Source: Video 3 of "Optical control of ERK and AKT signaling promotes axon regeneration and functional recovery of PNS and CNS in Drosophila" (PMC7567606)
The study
The authors use light-controlled signalling proteins, optoRaf (Raf/MEK/ERK pathway) and optoAKT (AKT pathway), in cultured mammalian cells and in Drosophila larvae, to test what each pathway does in injured neurons.

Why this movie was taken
It is part of the basic testing of optoRaf in cultured cells. A BHK21 cell (hamster kidney line) was transfected with optoRaf and ERK2-EGFP and recovered overnight. optoRaf has two parts: CIBN-CaaX, an unlabelled anchor at the plasma membrane, and CRY2-mCherry-Raf1, designed to bind CIBN under blue light. Top panel (red): CRY2-mCh-Raf, labelled CRY2PHR-mCh-Raf. Bottom panel (green): ERK2-EGFP, labelled ERK-GFP, showing where ERK is. The panels appear to show the same field. Blue and green light (200 ms exposures) were given every 10 s; blue light both images GFP and stimulates optoRaf. The printed clock runs from 00:00 to 09:40, labelled 'sec' but most likely minutes:seconds. Scale bar 10 µm. Live fluorescence imaging; the exact microscope is not stated for this movie.

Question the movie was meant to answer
Does the distribution of ERK in the cell change during light stimulation of optoRaf, and if so, how and when?

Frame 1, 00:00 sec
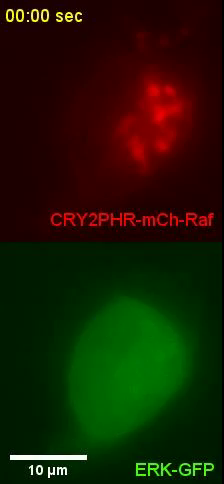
This BHK21 cell carries a Raf/MEK/ERK cascade with a light-operated entry point. Normally, active Ras at the plasma membrane recruits Raf, which phosphorylates MEK, which in turn phosphorylates ERK. In optoRaf, blue light should make CRY2-mCherry-Raf1 bind the CIBN-CaaX anchor, bringing Raf to the membrane without a growth factor. In resting cells, ERK is known to be held largely in the cytoplasm, partly by MEK. Once phosphorylated it lets go and can enter the nucleus, so ERK2-EGFP position is an indirect readout of pathway activity. The experiment asks whether repeated blue pulses shift that balance.

At the start, ERK is not concentrated in the nucleus and is probably slightly depleted there. ERK2-EGFP is brightest on the side of the Raf clumps, while the opposite side is a few per cent dimmer, with a faint curved border between the two. The dimmer side is the best candidate for the nucleus. The shallow contrast suggests that overexpressed ERK2 exceeds its cytoplasmic anchors and spreads into both compartments, though out-of-focus light above and below a nucleus would also flatten it. Raf is not outlining the cell edge. A faint diffuse pool accompanies bright clumps in the presumed perinuclear cytoplasm. These may be CRY2 aggregates, Raf on internal membranes that carry CIBN-CaaX, or mCherry retained in lysosomes, where it stays fluorescent (PMC3931630). This frame cannot distinguish them, or exclude some light-induced clustering before recording.

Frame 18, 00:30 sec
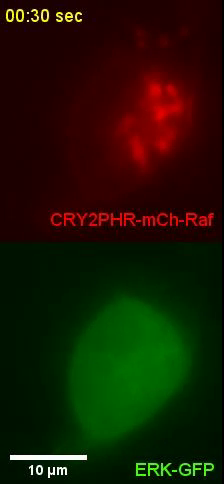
ERK has not yet visibly responded, and Raf recruitment to the plasma membrane, expected by now, cannot be confirmed. Over the first three pulses the diffuse CRY2-mCherry-Raf1 haze thins by only about 4%, little more than bleaching could cause, and any rim along the edge of the cell body is no stronger than its own fluctuations. In NIH 3T3 cells with the same Raf construct, three pulses were enough to move half of it to the membrane (PMC3965503), so recruitment may be happening here beneath blur from the thick cell and the glare of the clumps.

The bright Raf clumps keep their number and positions, so they look like a pre-existing, poorly mobile pool rather than clusters growing under these pulses.

ERK2-EGFP keeps its starting pattern, slightly dimmer in the presumed nucleus than in the cytoplasm around the clumps. A lag is expected, because Raf must first phosphorylate MEK, MEK must phosphorylate ERK, and ERK must then cross the nuclear pores, typically over minutes.

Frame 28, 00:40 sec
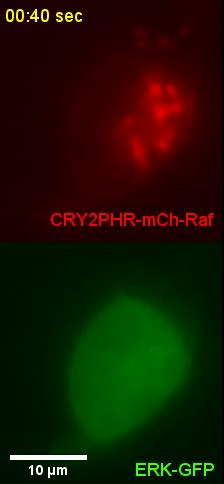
The cascade shows no visible step forward across this single 10 s pulse interval. ERK2-EGFP keeps the same shallow pattern, slightly brighter in the cytoplasm around the Raf clumps than in the dimmer presumed nucleus, so any ERK phosphorylated so far has not measurably changed the balance between the two. This does not mean the kinases are idle, because MEK and ERK phosphorylation cannot be seen with this reporter until enough ERK moves.

CRY2-mCherry-Raf1 gains no detectable rim at the cell edge. Raf already bound should persist through the gaps between pulses, since CRY2–CIBN pairs with Raf1 separate with a half-life of about 5 min in NIH 3T3 cells (PMC3965503). Light should therefore be accumulating Raf at the membrane rather than starting afresh with each pulse, but this movie cannot show it. The Raf clumps keep their shape and position, again arguing against pulse-by-pulse clustering.

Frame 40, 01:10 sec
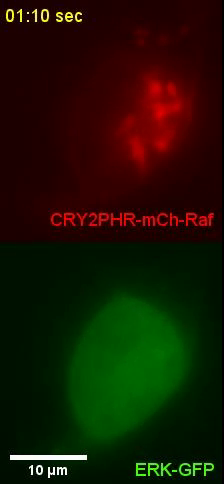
ERK has still not moved measurably toward the nucleus after about seven pulses, so any active ERK remains too small a share of the ERK2-EGFP pool to shift its distribution. ERK2-EGFP dims slightly everywhere, probably by bleaching, while the presumed nucleus stays about 3% below the cytoplasm around the Raf clumps, as at the start. The unchanged ratio matters more than the brighter clump side itself: import would erode that contrast, not strengthen it. Just over a minute is also short for the full relay from Raf through MEK to ERK entry. Even in resting fibroblasts, ERK2-GFP takes about three minutes to exchange across the nuclear envelope (PMC2585810).

CRY2-mCherry-Raf1 shows no gain at the cell edge. The clumps hold their arrangement through repeated light, which supports a poorly mobile store, though whether its Raf can signal is unknown. Membrane recruitment therefore remains plausible but unproven here.

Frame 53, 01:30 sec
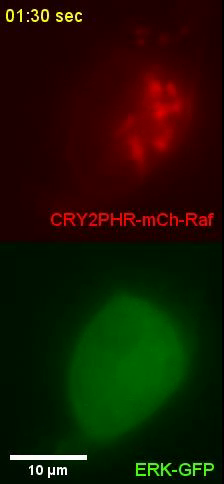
ERK keeps essentially its starting distribution, and the region to watch for import is the dimmer one. The border between that region and the brighter cytoplasm around the Raf clumps looks a little cleaner than at 01:10, which makes a nucleus holding slightly less ERK the most natural reading. The contrast across it has not grown: the dimmer side is still 2–3% below the clump side. The lower end of the cell body dims slightly more than the presumed nucleus, which might be the first cytoplasmic loss of ERK, but the cell is thin there and small shape or focus changes would do the same. Import should first erase the nuclear dimness and only later make the nucleus bright.

CRY2-mCherry-Raf1 shows no recruitment to the cell edge, and its clumps neither multiply nor move. Any ERK response now would probably reflect Raf recruited too faintly to see, acting through MEK.

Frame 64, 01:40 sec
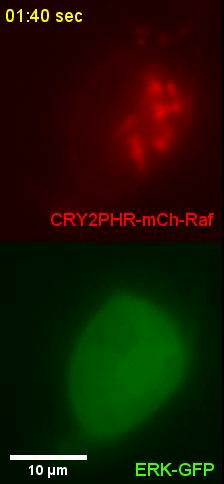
The cascade takes no clear new step over this single pulse interval. ERK2-EGFP keeps the pattern noted at 01:30, dimmer in the presumed nucleus and brighter in the cytoplasm around the Raf clumps, with a curved border between them. Persistence of that border through several pulses fits a real compartment boundary better than uneven noise.

The identity of the two regions decides what import would look like. The Raf clumps overlap the brighter one, which suits thick perinuclear cytoplasm rich in organelles, and the smooth dimmer region beside it suits a nucleus from which resting ERK is partly kept out. In starved fibroblasts, ERK2-GFP is likewise less concentrated in the nucleus (PMC2585810). Without a nuclear marker this remains an inference, but it predicts that signalling will erase the present contrast.

CRY2-mCherry-Raf1 neither gathers visibly at the cell edge nor forms new clumps.

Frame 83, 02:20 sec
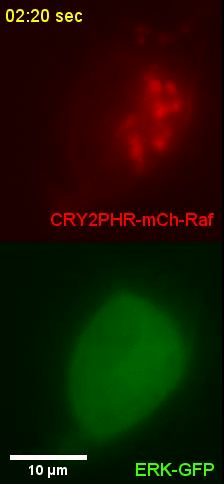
ERK is probably beginning to enter the nucleus after four more pulses, though the shift is only just measurable. The presumed nucleus is now about 1% dimmer in ERK2-EGFP than the cytoplasm around the Raf clumps, down from 2–3%. Its own signal barely falls while the cytoplasm loses a few per cent. Bleaching should dim both compartments together, so a drop confined mainly to the cytoplasm fits ERK released from MEK and other anchors moving inward. The dimmer region is still recognisable by its curved border, so to the eye the pattern looks much as before.

CRY2-mCherry-Raf1 gives no new membrane signal. Its clumps keep their arrangement and dim slightly, more likely through bleaching than through Raf being released to the membrane. Faint Raf spots lie beyond the ERK2-EGFP body, so thin cytoplasm may extend further than that outline unless the spots belong to a neighbour. This makes the true plasma membrane hard to place and a rim harder to detect.

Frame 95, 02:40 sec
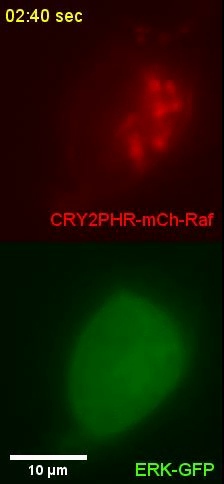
ERK continues to shift inward, and the contrast between the compartments is now nearly gone. The presumed nucleus has drawn level with the cytoplasm around the Raf clumps in ERK2-EGFP, after starting about 3% below it. The curved border of the dimmer region is softer because nuclear ERK is catching up. A fading border is what early import should look like when the nucleus begins dim, and blur is unlikely because the Raf clumps stay equally sharp. The change is small, probably because active ERK is still a minor fraction of an overexpressed pool.

CRY2-mCherry-Raf1 keeps its clumps in the same arrangement and gains no detectable rim. ERK is therefore responding without any visible Raf movement. That is compatible with recruitment too dim to resolve here, but it leaves the link to Raf inferred rather than seen.

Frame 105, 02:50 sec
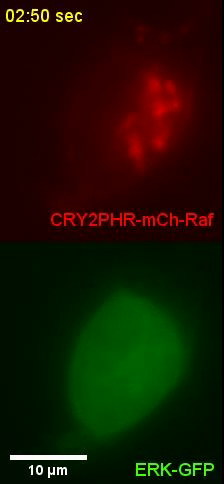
ERK and Raf change little over this single pulse. ERK2-EGFP is about equal in the presumed nucleus and in the cytoplasm around the Raf clumps, with the nuclear side at most 1–2% higher, and the old dim patch is hard to trace. The clumps neither move, grow nor disperse, and CRY2-mCherry-Raf1 does not gain at the cell edge.

The whole ERK2-EGFP oval measures roughly 15 by 19 µm, small for a spread fibroblast-like cell but reasonable for the compact, thick body of one. The Raf clumps lie inside the oval, and the dimmer nuclear region occupied only part of it, so the oval is better read as nucleus plus perinuclear cytoplasm than as one large nucleus. Thinner cytoplasm, faint in both labels, may extend beyond it.

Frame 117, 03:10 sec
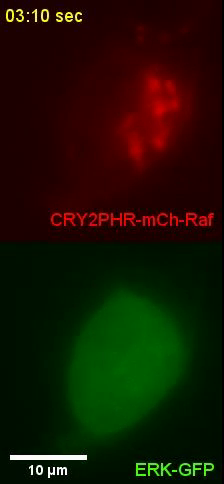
ERK keeps edging into the nucleus after about three minutes of stimulation, although the cell body now looks almost uniform. Over two more pulses, ERK2-EGFP in the presumed nucleus becomes about 3% brighter than the cytoplasm around the Raf clumps. The evenness is a crossing point: the nucleus has lost its initial deficit but not yet gained enough to stand out. Most of the relative gain still comes from the cytoplasm losing signal faster than the nucleus, as expected if import offsets bleaching there.

CRY2-mCherry-Raf1 gains nothing at the cell edge, and its clumps keep the same shapes and spacing. That stillness bears on what they are: freely trafficking vesicles would usually shift between 10 s pulses, so tethered aggregates or a stationary perinuclear compartment now seem more likely. Neither possibility shows whether the Raf in them can reach MEK.

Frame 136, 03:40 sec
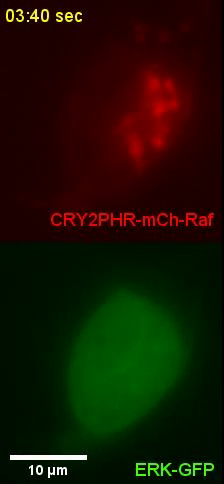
ERK import becomes easier to see in the balance than in the picture. Over three more pulses, ERK2-EGFP in the presumed nucleus rises from about 3% to 7% above the cytoplasm around the Raf clumps. Nuclear signal no longer falls, while the cytoplasm loses about 4%, so incoming ERK is now cancelling bleaching in the nucleus. The cell body still looks nearly even because the two compartments have only just exchanged rank. The pace is quickening, which suits a relay in which active MEK and ERK build up before much ERK has crossed the pores.

The Raf clumps keep their arrangement, and CRY2-mCherry-Raf1 gains no clear signal at the cell edge. A faint CRY2-mCherry-Raf1 haze runs past the lower end of the oval, where ERK2-EGFP also leaves a weak tail, so the cell probably extends a thin process there. The oval is then the thick cell body rather than the whole cell.

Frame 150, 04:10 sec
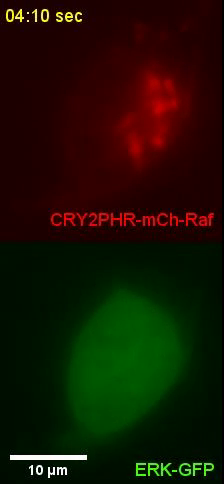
ERK continues to accumulate in the nucleus, and after about four minutes the original pattern is reversed. Over three pulses, ERK2-EGFP in the presumed nucleus reaches about 13% above the cytoplasm around the Raf clumps, having started slightly below it. Nuclear signal holds steady while the cytoplasm loses about 5%, which uniform bleaching cannot produce. Edges are still soft, probably because cytoplasm above and below the nucleus adds signal to both regions.

This timing agrees with optoRaf in NIH 3T3 cells, where nuclear ERK2-GFP was clearly visible after 5 min of light (PMC3965503). Continued pulsing should keep CRY2 bound to CIBN, so MEK probably goes on phosphorylating ERK faster than phosphatases reverse it. The CRY2-mCherry-Raf1 clumps keep their shapes and spacing, and no rim strengthens at the cell edge, so the upstream step remains unseen.

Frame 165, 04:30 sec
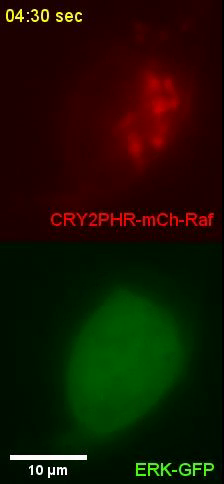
ERK is now rising in the nucleus outright. Over two more pulses, nuclear ERK2-EGFP brightens by about 2% while the cytoplasm around the Raf clumps loses a similar amount, bringing the nucleus to about 18% above it. Bleaching can only dim, so brightening in one compartment as its neighbour fades is strong evidence of net import. The difference is still soft to the eye, and the lower end of the cell body is becoming the dimmest part, as expected of cytoplasm with no nucleus above or below it.

CRY2-mCherry-Raf1 gains no rim at the cell edge, and the clumps hold their spacing. ERK2-EGFP matches the clumps only very weakly, and thicker cytoplasm at those sites could explain that, so they do not strongly concentrate ERK. This is unsurprising, since Raf acts on ERK through MEK rather than holding it. Whether the clumped Raf signals remains unknown.

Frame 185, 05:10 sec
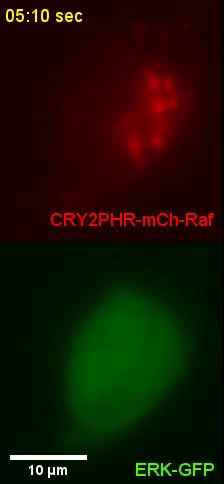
ERK is accumulating in the nucleus, and the nucleus now begins to emerge as a brighter, elongated region on the side away from most Raf clumps. Over these four pulses nuclear ERK2-EGFP brightens by another 2% or so, while the cytoplasm around the clumps and the lower end of the cell body dim by about 5%. The nucleus thus reaches about 27% above the clump side. The opposite signs argue for movement from cytoplasm to nucleus rather than bleaching, and the Raf clumps stay equally sharp, so a focus change is an unlikely cause. Phosphorylated ERK released from its cytoplasmic anchors is the expected source.

CRY2-mCherry-Raf1 makes no visible move to the cell edge, and its clumps keep their spacing while dimming marginally, probably through bleaching. The ERK shift probably comes from Raf recruited earlier, acting through the slower MEK and ERK steps, though that recruitment was never resolved here.

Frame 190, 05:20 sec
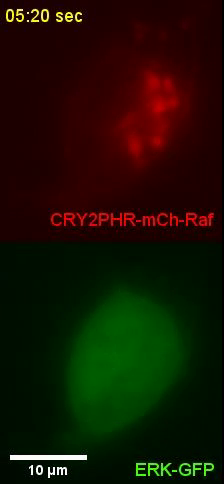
ERK gains slightly more ground in the nucleus during this single pulse, continuing the trend of the preceding minute. The elongated nuclear region stays brighter in ERK2-EGFP than the cytoplasm around the Raf clumps, now by about 29%, and the lower end of the cell body stays dim. Ten seconds adds only a couple of per cent, so the step is too small to judge by eye, but it has the same sign as those before it. Steady small gains suit continuous import through nuclear pores, with active ERK supplied by ongoing MEK activity, rather than a sudden switch.

The CRY2-mCherry-Raf1 clumps keep their shapes and spacing, and no rim strengthens at the cell edge, so this pulse adds no detectable Raf recruitment.

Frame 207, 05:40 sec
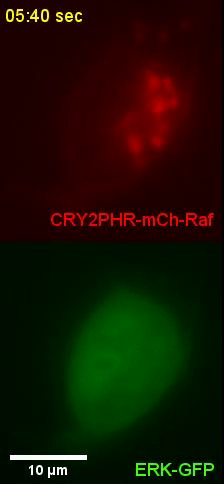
ERK continues to fill the nucleus, and structure inside it starts to show. Over these two pulses ERK2-EGFP in the nucleus climbs to about 35% above the cytoplasm around the Raf clumps, brightening itself while the cytoplasm dims. A small patch inside the nuclear region, with a brighter surround, becomes easier to see. A nucleolus could look like this, because its dense interior often holds less of a soluble protein than the surrounding nucleoplasm. The patch was not distinct when nuclear ERK was low and is now about 3% below its surround, which fits ERK rising in the nucleoplasm around a structure that partly excludes it. A vacuole lying over the nucleus remains possible.

CRY2-mCherry-Raf1 clumps keep their arrangement, and no rim strengthens at the cell edge, so the ERK change probably follows from Raf recruited earlier.

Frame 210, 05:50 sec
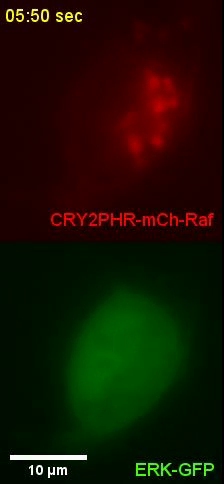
ERK gains a little more in the nucleus over this single pulse, to about 38% above the cytoplasm around the Raf clumps. The small step continues a steady trend rather than a one-frame flicker, and most of it comes from ERK2-EGFP falling in the cytoplasm while the nucleus holds or rises slightly. The nucleus now reads as an elongated region on the side away from most Raf clumps, with a soft border toward them.

The dimmer patch inside it stays in place. Persistence fits a stable structure that partly excludes ERK, probably a nucleolus, and is hard to reconcile with noise.

The CRY2-mCherry-Raf1 clumps keep their spacing and no rim strengthens, so any continuing signal would come from Raf already recruited, or from recruitment too faint to see here.

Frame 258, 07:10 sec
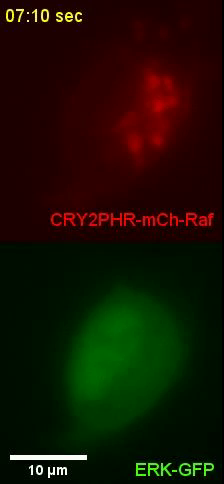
ERK's move into the nucleus is now plain, and this is the stretch of fastest accumulation. Over these eight pulses, nuclear ERK2-EGFP brightens by about 3% while the cytoplasm around the Raf clumps loses about 11%, so the nucleus goes from about 1.4 to 1.6 times the cytoplasm. A rounded border appears around an elongated nucleus of roughly 13 by 7.5 µm, on the side away from most clumps, which fits phosphorylated ERK leaving its cytoplasmic anchors and accumulating inside. The dimmer patches within it are probably nucleoli. A slow focus change is an unlikely explanation, because the nucleus brightens as the cytoplasm fades and the Raf clumps stay sharp.

CRY2-mCherry-Raf1 shows no matching move, and its clumps hold their arrangement. The ERK shift therefore probably reflects Raf recruited earlier and kept active by continued light, acting through MEK. Import has been building for several minutes, so what changes here is that it has outgrown the overexpressed background.

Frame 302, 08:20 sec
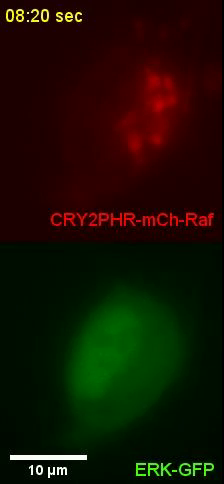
ERK continues to shift into the nucleus, but more slowly than before. Over these seven pulses the elongated nucleus goes from about 1.6 to 1.7 times as bright in ERK2-EGFP as the cytoplasm around the Raf clumps, and the dimmer patches inside it, probably nucleoli, stand out a little more. Nuclear signal now only holds level while the cytoplasm loses about 8%, so import still at least offsets bleaching in the nucleus. A shrinking cytoplasmic supply, phosphatases and nuclear export could all slow the gain. True enrichment is probably higher than it looks, because cytoplasm above and below the nucleus blurs the two compartments together. The Raf clumps sharpen only marginally, so a focus drift cannot account for the change.

With the nucleus clearer, most CRY2-mCherry-Raf1 clumps can be placed beside it, overlapping only its margin. This suits a perinuclear compartment such as Golgi or lysosomes, or cytoplasmic aggregates. They keep their arrangement and no membrane rim strengthens, so ERK moves without any new visible Raf recruitment.

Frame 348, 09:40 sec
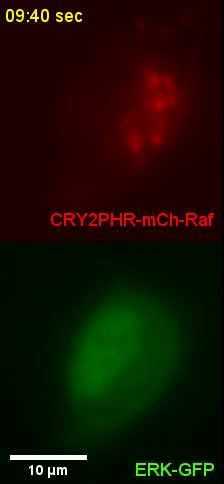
ERK's nuclear enrichment is still creeping up at the end of the recording. Over these eight pulses, the elongated nucleus goes from about 1.7 to 1.8 times as bright in ERK2-EGFP as the cytoplasm around the clumps, its border there is slightly easier to follow, and the dimmer patches, probably nucleoli, keep their places. The gain is about a third of that between 05:50 and 07:10. Nuclear signal now falls slightly while the cytoplasm falls faster, so import and export may be nearing balance, with phosphatases and nuclear exit offsetting continued MEK activity. Uniform bleaching cannot explain the slowing, because it leaves the ratio unchanged.

CRY2-mCherry-Raf1 clumps dim marginally but hold their arrangement, and no membrane rim strengthens. A faint, blurred Raf spot well outside the ERK-rich body travels several micrometres and is lost from view, so it is mobile, unlike the clumps, though it may not belong to this cell.

Overall, ERK goes from slightly depleted in the nucleus to nearly twofold enriched over less than ten minutes of pulsing. The first measurable gain comes at about two minutes, equality by about 02:40 and steady accumulation after that. The delay fits a Raf–MEK–ERK relay, but without a dark or no-Raf control this movie cannot prove that optoRaf caused it.

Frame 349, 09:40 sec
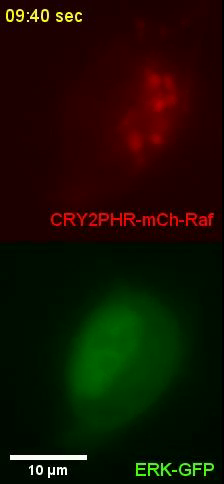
ERK and Raf show no further change, and none could be expected: the clock still reads 09:40, so this is the last time point repeated. ERK2-EGFP remains enriched in the elongated nucleus, about 1.8 times the cytoplasm around the clumps, with the probable nucleoli still dimmer, and the CRY2-mCherry-Raf1 clumps sit beside it as before. Because no new interval was sampled, this stillness does not support the idea that nuclear import and export have reached balance; ERK could have kept accumulating after the recording ended.

The final state is therefore a clear but partial shift, with plenty of ERK2-EGFP still in the cytoplasm. Probably only part of the overexpressed pool is phosphorylated at any moment, while phosphatases and nuclear export oppose entry. Whether ERK would return to the cytoplasm once CRY2 releases CIBN in the dark is not tested here.

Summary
OptoRaf is designed so that blue light binds CRY2-mCherry-Raf1 to CIBN-CaaX at the plasma membrane. Raf then activates MEK, MEK phosphorylates ERK, and phosphorylated ERK can enter the nucleus. In this cell no Raf rim rose above the noise, so recruitment is inferred from the design and not seen; another BHK21 cell from the same study does show Raf leaving the cytosol within seconds of light. The bright perinuclear Raf clumps stayed in place throughout.

ERK2-EGFP started slightly dimmer in the nucleus than in the cytoplasm around the clumps. That deficit began to shrink at about two minutes and was gone by about 02:40, so the cell body looked almost even near 03:10 because the compartments were crossing over. From about 04:10 nuclear signal rose outright while the cytoplasm faded, which bleaching cannot produce. The elongated nucleus stood out from about 05:10 and became plain by 07:10, and the gain slowed afterwards.

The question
Yes, ERK's distribution changes: it moves gradually from cytoplasm to nucleus. The ratio of nuclear to clump-side cytoplasmic ERK2-EGFP was about 0.97 from 00:00 to 01:10, 0.99 at 02:20, 1.07 at 03:40, 1.13 at 04:10, 1.27 at 05:10, 1.38 at 05:50, 1.60 at 07:10 and 1.82 at 09:40. Import is thus first measurable at about two minutes, fastest at about 05:20–06:20, and slowing but not clearly finished at the end. Out-of-focus light means these ratios probably understate the true enrichment. The course resembles optoRaf in NIH 3T3 cells, where nuclear ERK2-GFP was clear after 5 min (PMC3965503).

The movie answers whether and when ERK redistributes in this one cell, but only partly how. It has no nuclear marker, dark baseline, or control lacking Raf or CIBN. It therefore cannot prove that optoRaf caused the shift, or directly show ERK phosphorylation.

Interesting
1. ERK's response has a lag of about two minutes, then accelerates, then slows. A MEK–ERK relay followed by exchange through nuclear pores, which takes about three minutes for ERK2-GFP in resting fibroblasts and less after stimulation (PMC2585810), could explain this; so could an overexpressed pool that hides the first active ERK. Confidence is high for the time course, low for its cause. Test with a nuclear marker, low ERK2-EGFP expression, an ERK activity reporter and MEK inhibition.

2. The Raf clumps stay beside the nucleus and neither multiply nor strongly collect ERK; a weak match at the start fades as ERK leaves the cytoplasm. They could be aggregates, mCherry retained in lysosomes, or Raf on internal membranes carrying CIBN-CaaX. In the study's other optoRaf cell, perinuclear Raf spots lie in the same area as internal CIBN, which favours the last idea. Confidence is high that they persist, low on identity. Test with organelle markers, photobleaching recovery, and a CRY2-mCherry control without Raf.

3. A dimmer patch appears in the nucleus only as ERK fills it. It is probably a nucleolus, which would suggest that entering ERK fills the nucleoplasm but is partly excluded there. Confidence is moderate. Test with a nucleolar marker and confocal sections, comparing ERK2-EGFP with free EGFP to separate specific exclusion from general crowding.

